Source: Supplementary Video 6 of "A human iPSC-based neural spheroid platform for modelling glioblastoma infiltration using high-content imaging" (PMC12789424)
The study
The authors culture patient-derived glioblastoma cell lines (GBM1, GBM20) with neural spheroids made from human induced pluripotent stem cells, which extend axons over a laminin-coated surface. They image how the cells move and test inhibitors on them. A human neural stem cell line, NS17, is the non-tumourigenic control.

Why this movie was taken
It is the axon-free condition for NS17. The cells are plated alone on laminin-coated glass, with no spheroid and no axons; companion movies show NS17 with axons and both glioblastoma lines with and without axons. The cells are unlabelled and were imaged on a Livecyte quantitative phase imager, so brightness is not a fluorescent reporter. The coloured outlines appear to be the software's cell masks, used to identify and track cells. Single panel. Images were taken every 15 min for 24 h; the printed clock (read as h:min) runs from 00:00 to 23:59. No drug is mentioned. No scale bar is visible in the frames supplied.

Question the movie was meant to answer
How do NS17 cells move on laminin alone, in what directions and how fast, for comparison with cells on axons?

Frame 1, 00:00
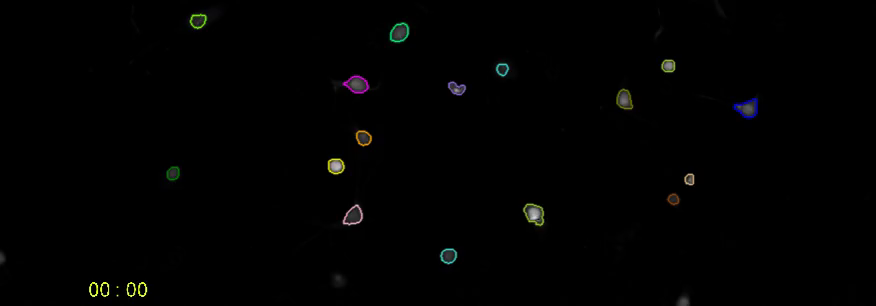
These are human NS17 neural stem cells, sparsely plated on laminin with no axons to follow, so each cell must set its own direction. In neural stem cells generally, integrins such as α6β1 bind laminin and couple it to actin. Actin polymerisation pushes a leading process forward, adhesions grip, and myosin II pulls the cell body and nucleus along. A flat laminin coat provides grip but no built-in track, so the expectation is that headings vary between cells and drift over hours. Axons might instead act as linear guides, and this movie supplies the baseline for that comparison.

At the start, about sixteen outlined objects, mostly well-separated cells, are in mixed states of attachment. Several are already polarised: one spindle-like cell tapers into a thin process ending in a faint fan, probably a lamellipodium, and another is angular, as if pulled from several adhesions. These thin extensions lie outside the masks, so tracking follows mainly the thick cell bodies. Others are round and compact. Phase signal reports optical thickness and dry mass, so the brightest round cells are thick and little spread; they could be loosely attached, entering mitosis or dying. The small two-lobed object may be a fragmenting cell. One frame cannot show speed or direction.

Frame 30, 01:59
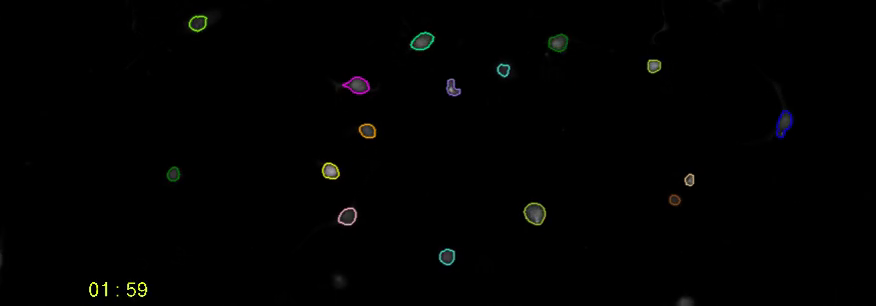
The NS17 population splits into a few cells that migrate freely and many that barely move, and the movers do not share a direction. The fastest mover travels several body lengths: it first slides sideways, then turns roughly a right angle, stretching with a thin trailing process before rounding up again with no tail visible. Its mask changes identity on the way, which could break one path into several tracks. The angular cell moves the opposite way. It draws in a process carrying a swelling, then becomes bipolar with two long, curved processes. Protrusions probably compete, with actin and adhesion favouring one while myosin II retracts another.

The spindle-like cell with the fan hardly moves, so polarity alone does not predict migration; its opposing adhesions may be balanced. The bright lobed cell becomes smoother, broader and dimmer, consistent with flattening onto laminin rather than losing mass. The two-lobed object only changes shape, so its fate remains unclear.

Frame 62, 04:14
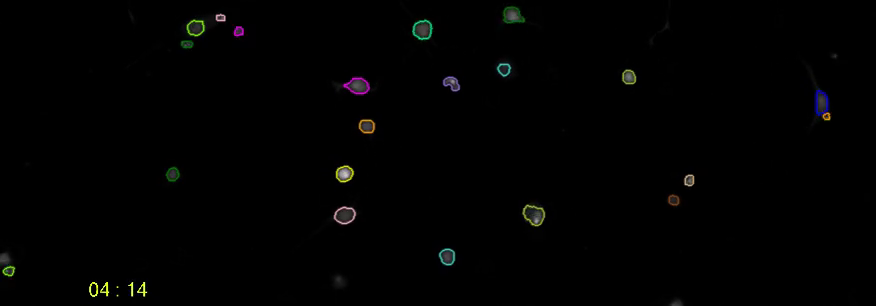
NS17 movement remains intermittent: individual cells keep, lose or reverse direction, while much of the population stays in place. The fastest mover of the opening hours carries on to the upper edge and turns along it, trailing a long thin process. It covers about two body lengths by 02:59, then stalls, briefly backs up at 03:44 and edges on more slowly. The tail may still be anchored, so release probably lags behind the front. The angular cell keeps moving away from the other cells but bends toward the upper edge, its body advancing between long processes as the rear one shortens, probably because adhesions there release under myosin II tension.

The bright, thick cell below the spindle-like cell drifts one way, then points a short protrusion the other way before its body follows, as if a new front had won. Another compact cell creeps steadily for about one and a half body widths with no visible process, so a round outline does not mean immobility.

The large cell's mask splits and rejoins without two bodies separating, so this is not evidence of division. Tiny masks around an almost stationary cell probably mark ruffles or process fragments, not new cells; counted as cells, they would distort the tracking.

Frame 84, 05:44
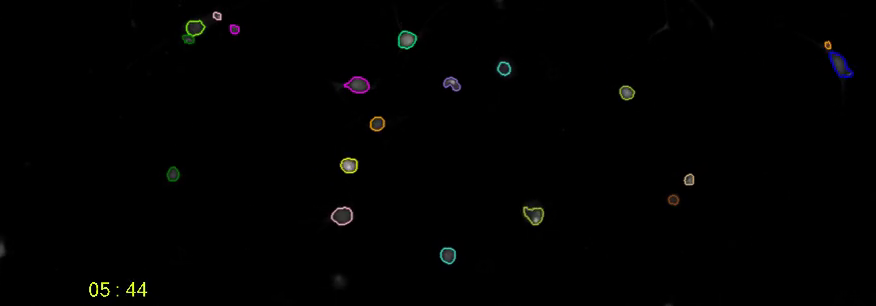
The angular cell, now clearly bipolar, shows that NS17 can move persistently without an axon track. Its body advances in near-even steps at every image, totalling over one body length in 90 min, with a long process ahead and a finer one trailing. The body gains on a small swelling beside the leading process, which still reaches beyond it, so myosin-driven pulling toward front adhesions is likely. The swelling may be a varicosity or attached debris. The leading process also swings sideways, so it is not a fixed rail.

The fastest mover of the first hours crosses the upper edge by 04:44 with thin processes still trailing into view, so the quickest track ends early. Another cell near the upper edge shifts outward, then inward by most of a body width, while a small round cell creeps over a body width without a visible process. The spindle-like, two-lobed and larger irregular cells stay put, but part of the irregular cell fades into a faint halo outside its mask. It could be a thin spread margin or a swollen bleb on an unhealthy cell.

Several objects appear for only one image, far from any migrating cell. They are probably floating cells or debris, and would count as false tracks.

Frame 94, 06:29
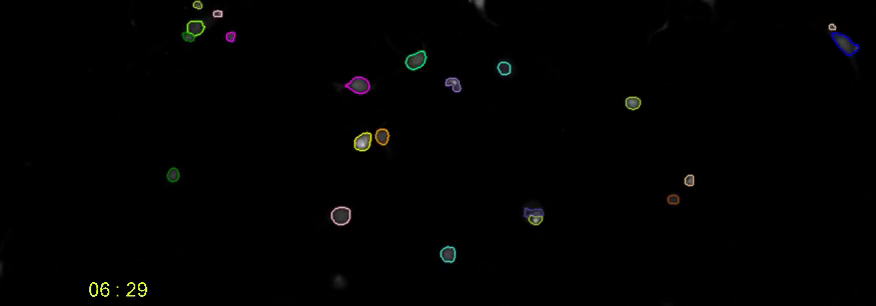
Two NS17 cells converge without a track, but show no lasting contact. The dim compact cell first approaches the bright thick cell, then turns sideways as the latter leaves its near-stationary phase. The thick cell speeds up over the last two images and tapers toward its neighbour, leaving only a narrow gap. Thin processes may already touch, or contact inhibition may have turned the dim cell, but one encounter could be chance; faint extensions beside it now suggest its movement is protrusion-driven.

The cell near the upper edge moves inward, leaving faint processes behind, then veers while its body elongates and dims, consistent with flattening on laminin. The bipolar cell keeps its heading but slows after its first step. Its swelling moves forward too, and their masks briefly merge, so it is probably carried with the process rather than fixed to the glass.

The larger irregular cell's mask splits again without two bodies separating. Most other cells stay nearly in place.

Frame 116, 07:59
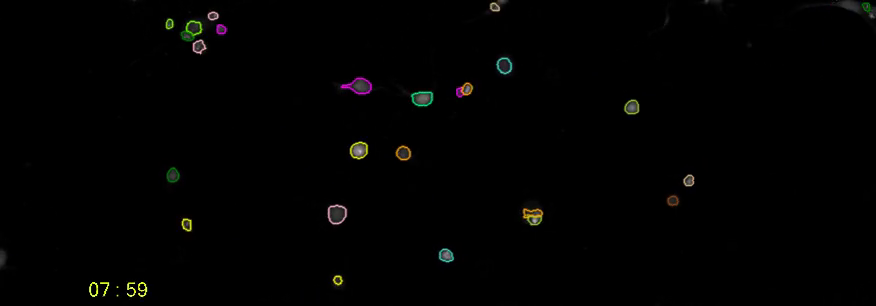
The two NS17 cells that met now part, which strengthens the case for contact repulsion. The dim compact cell moves away over the first half hour, then slows and rounds as its faint process disappears, while the thick cell loses its taper and later drifts slightly the other way. In other cells, contact locally suppresses Rac1-driven protrusion and activates RhoA contractility (PMC4761371), but no touching processes are resolved here.

The cell from the upper edge advances unevenly into the gap between the spindle-like and two-lobed cells, with its largest step around 07:29. Faint processes trail behind and a drawn-out rear corner relaxes, suggesting adhesion release. As it passes, the short hooked process on that side of the otherwise still spindle-like cell begins to lengthen from 07:44, so a stationary cell can still probe its surroundings.

The bipolar cell reaches the upper edge, turns along it and largely leaves view.

The lowest main cell contracts to little over half its area and brightens about twofold within one image interval, by 06:59, and stays compact. That fits rounding; mitosis, detachment or the shrinkage of a dying cell are possible, but no division follows here. The two-lobed object shifts and its mask splits only in the last image, so its fate remains open.

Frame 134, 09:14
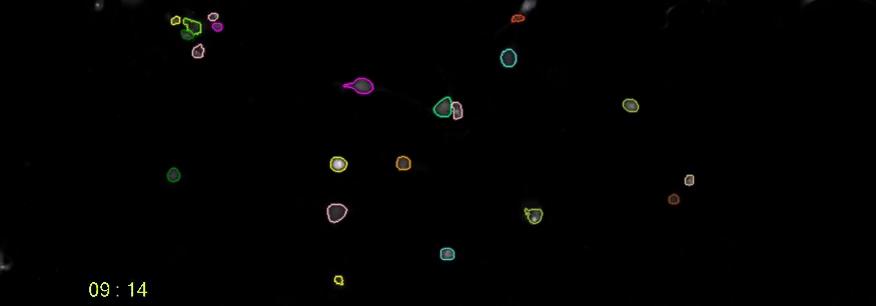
The cell from the upper edge now meets the two-lobed object, and the object moves before the cell body reaches it. The cell advances gradually with a pointed front while faint processes trail behind. One strand behind it leads back to the front of the spindle-like cell, whose thin process has grown out along the same line, so the two cells may be touching through it. The object stays almost fixed until 08:44, merges into one mask and shifts about half its length by 08:59 with a gap still visible, then moves about its own length to lie against the cell by 09:14. An unseen thin protrusion may have caught it and actomyosin pulled it in. It may be a dying fragment, but self-propulsion is possible and no uptake is visible.

The bright thick cell keeps moving away from its dim neighbour, becoming rounder and brighter, consistent with thickening; it may be entering mitosis or loosening its grip. The dim cell briefly elongates and shifts mainly in the first half hour, then stalls. Both initially shift in a similar direction, so their separation is not pure mutual repulsion.

The lowest main cell still has not divided more than two hours after contracting and dims slightly, which weakens mitosis; shrinkage of a failing cell becomes more likely. Spindle-like and larger irregular cell bodies remain in place.

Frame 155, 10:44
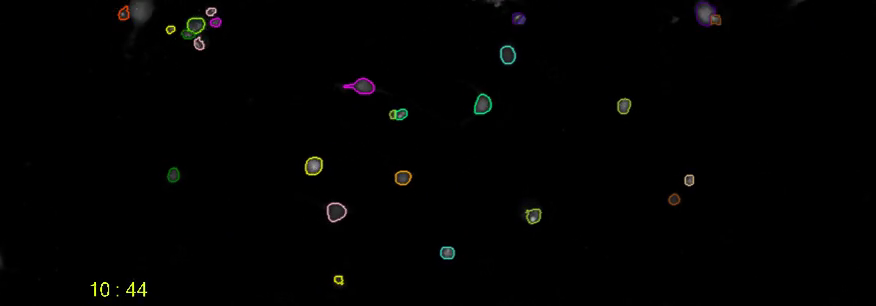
The cell from the upper edge parts from the two-lobed object, showing that their contact neither holds nor stops it. By 09:29 the object has jumped almost three of its lengths, from the cell's front to well behind it, and lies beside the thin strand that still runs from the spindle-like cell. It settles within one image and then stays put, with its mask mostly split in two, while the cell moves on through its former position. The cell covers roughly two body widths, fastest early. Retrograde actin flow could have carried the object over the cell's upper surface and shed it, or the strand or a trailing process may have pulled it. One jump followed by more than an hour of stillness suggests passive transport more than self-propulsion, and argues against uptake; the passage itself falls between images.

The bright thick cell creeps away from the others, mostly in one step around 10:14, and becomes dimmer and slightly broader. That fits renewed spreading, so mitotic entry now looks unlikely. Its dim neighbour drifts sideways about one body width, alternately elongating and rounding. Two much larger, thick cells come in over the upper edge by 10:44, one near the mask cluster and one at the far side, each carrying a small fragment. The lowest main cell remains undivided, and the spindle-like and larger irregular cells stay anchored.

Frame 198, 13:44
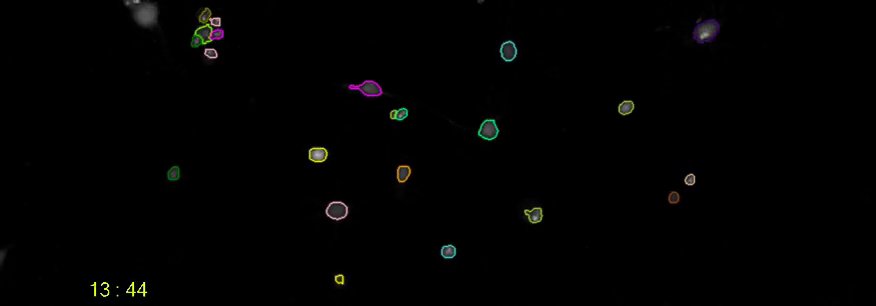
The NS17 population spends these three hours mostly in reversals, so movement by individual cells yields little net displacement. The bright thick cell first creeps nearly two body widths, mostly between 11:14 and 12:14, then turns and retraces all of the sideways part. Without a track, its dominant protrusion probably keeps switching sides. The cell that passed the two-lobed object wavers, stretches at 12:14, then shortens and moves off in the opposite direction, most clearly in the last half hour. The dim compact cell changes shape but ends near its start.

The spindle-like cell is not fully anchored: its body inches about a quarter of its length away from its thick process, toward its thin one. That thin process, short at the start of the movie, now runs several body lengths beside the two-lobed object, and from 12:29 it appears joined end to end with the passing cell. The process probably grips laminin or that cell and pulls its own body slowly forward.

The clustered small masks shift together, supporting pieces of one spread cell, although a tight cell group is possible. The two large cells that came in over the upper edge remain there, waver and do not divide. The lowest main cell remains undivided, making ordinary mitosis very unlikely.

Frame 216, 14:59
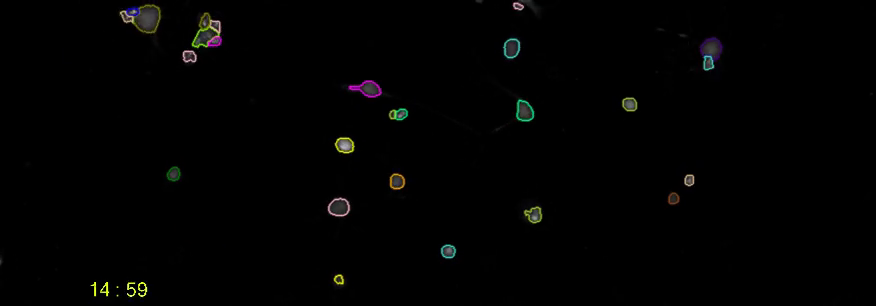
Sustained runs now replace reversals in two NS17 cells, so direction can persist for an hour without a track. The cell that passed the two-lobed object moves about two body widths away from it, stretching at 13:59 and then advancing at every image. A process from its rear still meets the tip of the spindle-like cell's long thin process, and by 14:59 the two form a sharp bend near where the runner's body had been. That suggests a cell-to-cell contact held at an old adhesion while the runner leaves, rather than a tail of the runner alone, though membranes are not resolved. The bright thick cell continues back about 1.5 body widths, mostly from 13:59 to 14:44, still rounded.

Near the upper edge, one of the large cells dims and broadens, consistent with flattening, then moves inward in the last half hour, its brightest part toward the front.

The lowest piece of the mask cluster pulls away by about two of its lengths, weakening my view that the pieces move as one; it could be a travelling ruffle or a separate fragment. The nearby large cell gains a mask but barely moves.

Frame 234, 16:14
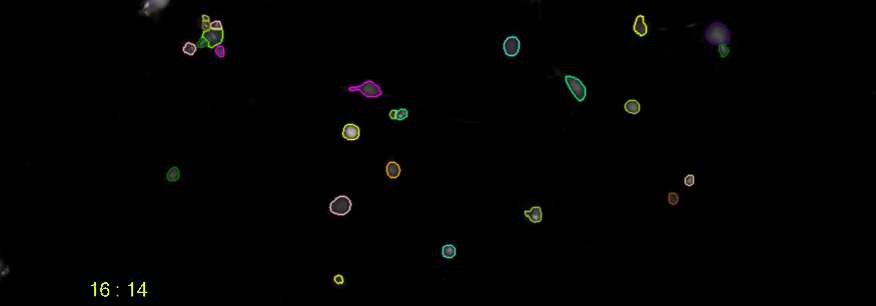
The NS17 cell that passed the two-lobed object extends its run without an axon track and even speeds up, showing that a persistent front can form on laminin alone. It covers more than two body lengths, with its largest steps after 15:44, yet travels nearly broadside: faint processes leave both ends while the flank leads. A thin Rac-driven lamella along that flank could pull it, though none is resolved. Its lower process loses its link with the spindle-like cell's process after 15:14 and is hardly visible at 15:44, but shows again as a short tail by 15:59. Losing that tether just before the largest steps fits release of drag. The spindle-like cell's long process stays behind, still rooted on its own body.

The bright thick cell and its dim neighbour now shift the same way; the dim cell elongates between two faint processes around 15:29, then stalls. The large cell that had moved inward from the upper edge drifts back outward, undoing part of its run, and the other large cell, in the far corner, slips partly out of view. Objects appearing near the upper edge are too discontinuous for crawling and probably float.

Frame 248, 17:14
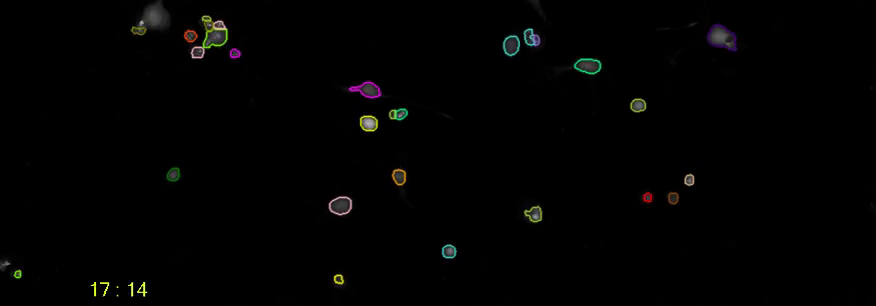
The NS17 runner slows and turns, so its fast front lasted hours but not indefinitely without a track. It covers about one body length toward the upper edge, roughly half the previous hour's distance, with its smallest step last. Its body rotates until it lies along that edge, so it still moves largely flank-first, with one long process behind its tapered end and a fainter one below. Uneven drag from the two could be turning the body.

The bright thick cell advances about one body width toward the gap between the spindle-like cell and the two-lobed object, mostly after 16:44. Its dim neighbour moves about half a width along a faint process in another direction, so their shared heading was brief. The long strand beside the spindle-like cell shortens from its free end, which is slightly thickened, while its base stays on that cell. This is how a cell withdraws its own process, so the strand is most likely the spindle-like cell's and not a fibre shed by the runner.

An object appears beside the oval upper cell by 16:29 and then stays nearby, more like settling than crawling.

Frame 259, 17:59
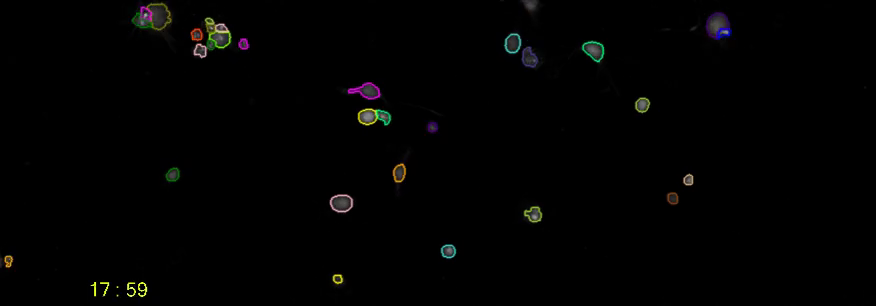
The NS17 runner keeps its reduced pace without an axon track, covering about two-thirds of a body length toward the upper edge. It still leads with its convex flank while processes sweep back from both ends, then shortens, brightens and becomes triangular by 17:59, with the lower process now the clearer one. That suggests contraction between two held anchors, whose drag may be braking it.

The two-lobed object moves about two-thirds of its length over two or three images to lie against the bright thick cell, which barely shifts. Nothing visible strikes the object, but it lay beside the spindle-like cell's long process, which is retracting at this time; that process or an unseen protrusion of the thick cell may be reeling it in, or it may crawl itself. No uptake is visible.

The object beside the oval upper cell moves about one body length inward after 17:29, with a faint skirt on its leading side. It may be an attached, crawling cell. However, another cell crosses the upper edge by 17:44 and sends a faint process its way, so pushing or pulling is possible too.

The dim compact cell extends processes at both ends yet stalls, consistent with balanced traction.

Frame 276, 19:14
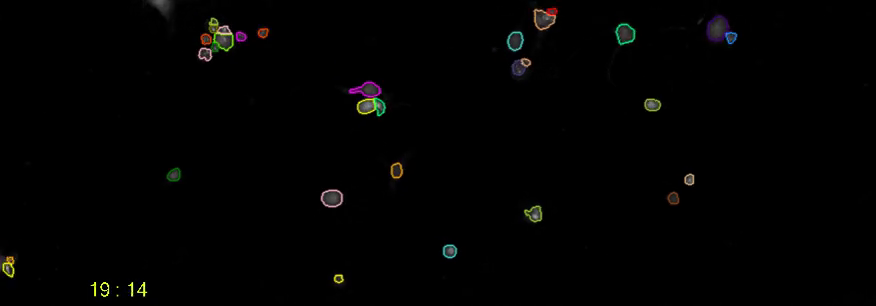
The NS17 runner turns along the upper edge without stopping, so it changes heading while keeping a steady, moderate pace. It covers about 1.5 body lengths in even steps, only slightly larger after 18:44. Of the two processes that may have been braking it, the fainter side one fades from view around then. The lower one lengthens behind the body, then looks shorter and curved by 19:14. Release of one anchor could tip the pull toward the opposite side, though the order of cause and effect is not resolved.

The bright thick cell creeps about half a body width until it abuts the spindle-like cell, and the two-lobed object travels with it step for step. That supports physical attachment rather than independent crawling. The spindle-like cell's long process has by now withdrawn almost to its body.

The cell at the upper edge comes further into view by 18:44, then pauses. Its thin process already reaches the object near the oval cell by 18:14 to 18:29, and the object then moves about one length inward. The faint skirt is now to one side of its path, not ahead, so it is poor evidence for a leading lamella; contact may have set the object moving.

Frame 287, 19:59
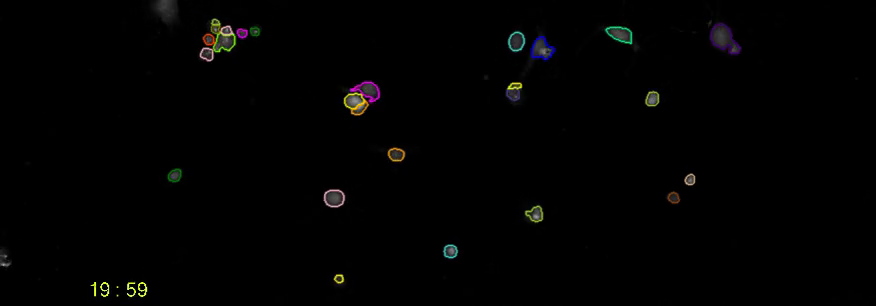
The NS17 cell that paused at the upper edge now migrates inward, moving about 1.3 body lengths in steps that grow at each image. A long process runs ahead of it throughout, so this looks like front-led migration: the process probably grips laminin while actomyosin hauls the body along it. In migrating neurons generally, leading-process extension and cell-body translocation are separate steps (PMC7490296). The process points toward the object beside the oval cell, which moves about 1.5 body lengths inward, over half of it by 19:29. The tip lies just behind the object at 19:14 and seems to touch it by 19:59, so the object could be pushed or repelled by contact, although independent crawling remains possible.

The runner stalls for the first time in hours: it wavers with little net shift, ending stretched along the edge. Its lower process is hardly visible by 19:44, so losing that anchor does not by itself restore speed.

The bright thick cell creeps beside the spindle-like cell's thick process, while the two-lobed object swings around its flank in the last step, as expected of attached cargo. The spindle-like cell's long thin process is gone by 19:59. The dim cell moves about one body length toward this group. Most others stay put.

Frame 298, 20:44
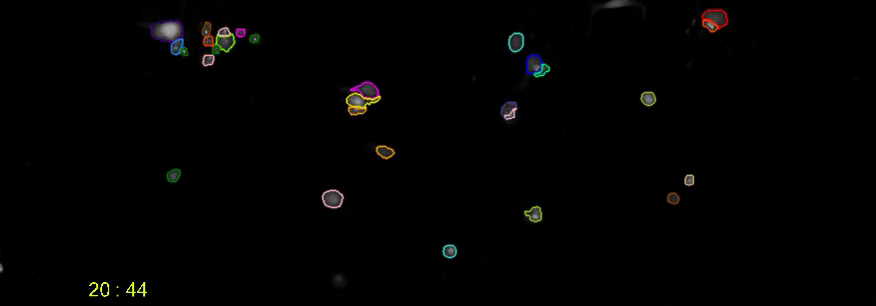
The NS17 runner regains speed and leaves across the upper edge, so its stall was only a pause. It moves flank-first in near-even steps, about one body length by 20:29, twice its earlier pace, with faint processes swept back from both ends. A broad front can therefore win even while both ends still drag, probably because actin-driven pull along the flank exceeds their grip. Its track now ends.

The inward-moving cell does the opposite: most of its roughly two-thirds body-length advance comes by 20:14, then it almost stops and rounds, although its leading process is still visible at 20:44. A forward process alone is thus not enough; myosin pulling or rear release may have lapsed. The object ahead continues for about one body length, so it can move on while the cell behind it hardly advances.

The dim cell creeps toward the spindle-like group between two faint processes. The large thick cell that had straddled the edge beside the mask cluster comes fully into view by 20:29, with small bright fragments at its flank and extending processes. The two-lobed object stays against the bright thick cell, consistent with attachment.

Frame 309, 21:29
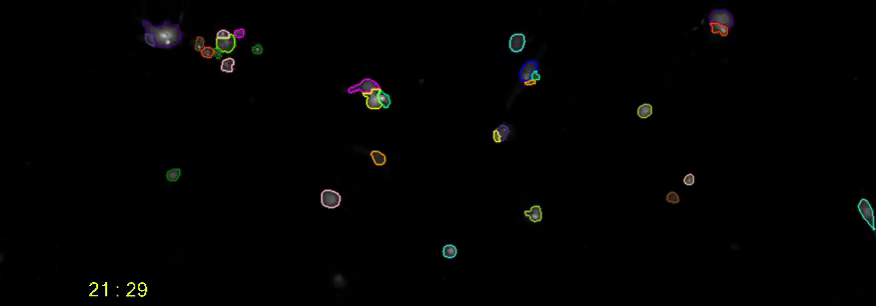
The bright thick NS17 cell reverses and creeps along the spindle-like cell's flank, about one body width in all in near-even steps, while the spindle-like cell stays put. A narrow extension of its mask points this way at 20:44, but the same strip had belonged to the spindle-like cell's mask until 20:29, so it may be that cell's margin and not a new front. Sliding over a neighbour's surface and pulling on laminin are both possible. The two-lobed object swings from the mover's outer flank to its leading side, mainly by 21:14. It may be attached, but retrograde flow would carry cargo rearward, so swivelling of the cell or the object's own crawling fits better.

The inward-moving cell restarts, covering about half a body length with its long process still pointing at the object ahead. That object speeds up and keeps its distance, so no contact is seen.

A round cell creeps about one body width without a visible process. The cluster's lowest piece slips sideways more than its own length, supporting independent movement. The large thick cell beside that cluster broadens with several processes, as if spreading, and the fragments at its flank come to overlie it as bright spots by 21:14. A tapered cell enters at the side by 21:29, too briefly to judge.

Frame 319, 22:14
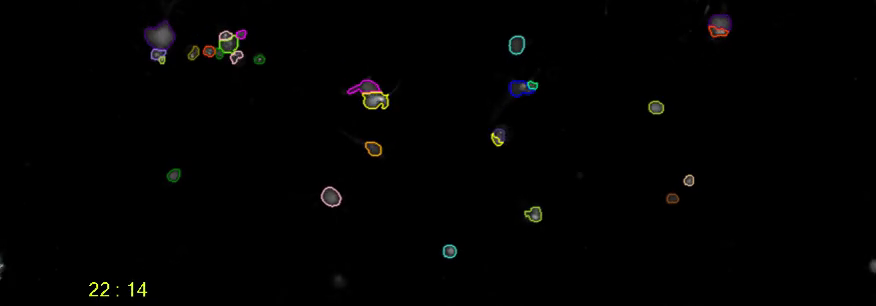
The inward-moving NS17 cell keeps up its restart, advancing about two-thirds of a body length in fairly steady steps along the line of its long process, which fits front-led traction. The object ahead almost stops, so their gap narrows, though any contact by the process is unresolved.

The large thick cell loses its bright spots by 21:44, just as a textured fragment reappears at its flank and stays there. The cell had carried such fragments into view and then lain beneath them. Phase adds where objects overlap, so a fragment has probably only slid off its surface, perhaps with surface flow, and need not be newly shed. In that step several cluster pieces jump in different directions, then settle. This further weakens the single spread-cell reading: they are probably loose fragments, perhaps tugged by the large cell's thin processes.

The tapered cell at the side runs along the edge by roughly two body lengths, largely leaving view. The dim cell first sends out a long process toward the spindle-like group, then moves that way as the opposite process shortens, while the bright thick cell stalls there. The two-lobed object's mask merges with it, which does not show uptake.

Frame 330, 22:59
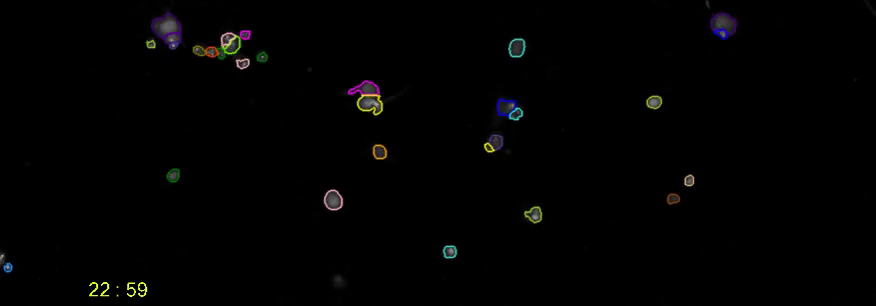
The inward-moving NS17 cell keeps its front, advancing about one body length along its faint leading process with the largest step by 22:44, while its thick, bright spot stays near the rear corner. This fits traction ahead pulling the body forward. A small mask swings from its side toward its front flank in that same step; it may be a side lobe or attached fragment.

The object ahead stays put while the gap narrows, then shifts away in the last image. That could be avoidance or pushing after touch by the process, but one small step could be chance and contact remains unresolved.

The dim cell does not sustain its approach to the spindle-like group. Its long leading process collapses to a stub by 22:29 and is almost gone by 22:44, and the cell then rounds and drifts back the other way. This is failure of the front, probably loss of grip or contraction of the process, and not release of the rear.

The large thick cell creeps back toward the upper edge as a small piece separates from its flank, while others stay attached, consistent with uneven adhesion. The bright thick cell becomes more compact but barely travels. A thin process now reaches away from its side of the spindle-like pair, its owner unresolved.

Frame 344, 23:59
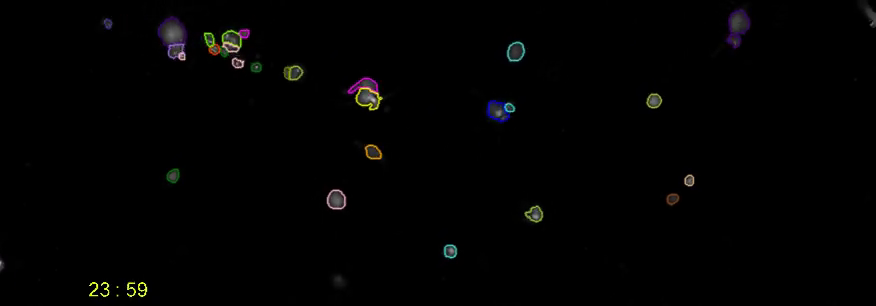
The crawling object ahead of the inward-moving cell seems to lose its grip and be carried away. It, or a look-alike, appears about five body lengths off by 23:14, passes below the spindle-like group, and stops near the mask cluster from 23:44. That is about a dozen body lengths in 45 min, far faster than its earlier crawling. A faint speck drifts the same way, so medium flow on a loosened cell is likelier than traction, though its identity between images is uncertain. Its small step away at 22:59 may therefore have been loosening, not avoidance. Counted as migration, this drift would inflate speed.

The inward-moving cell slows to about half a body length as its swinging process fades, consistent with a failing front. The strand beside the spindle-like pair shortens while both cells stay put.

Over the day, NS17 cells on laminin alone move in bouts with varied headings and reversals, while many barely travel. That is the baseline for axon guidance.

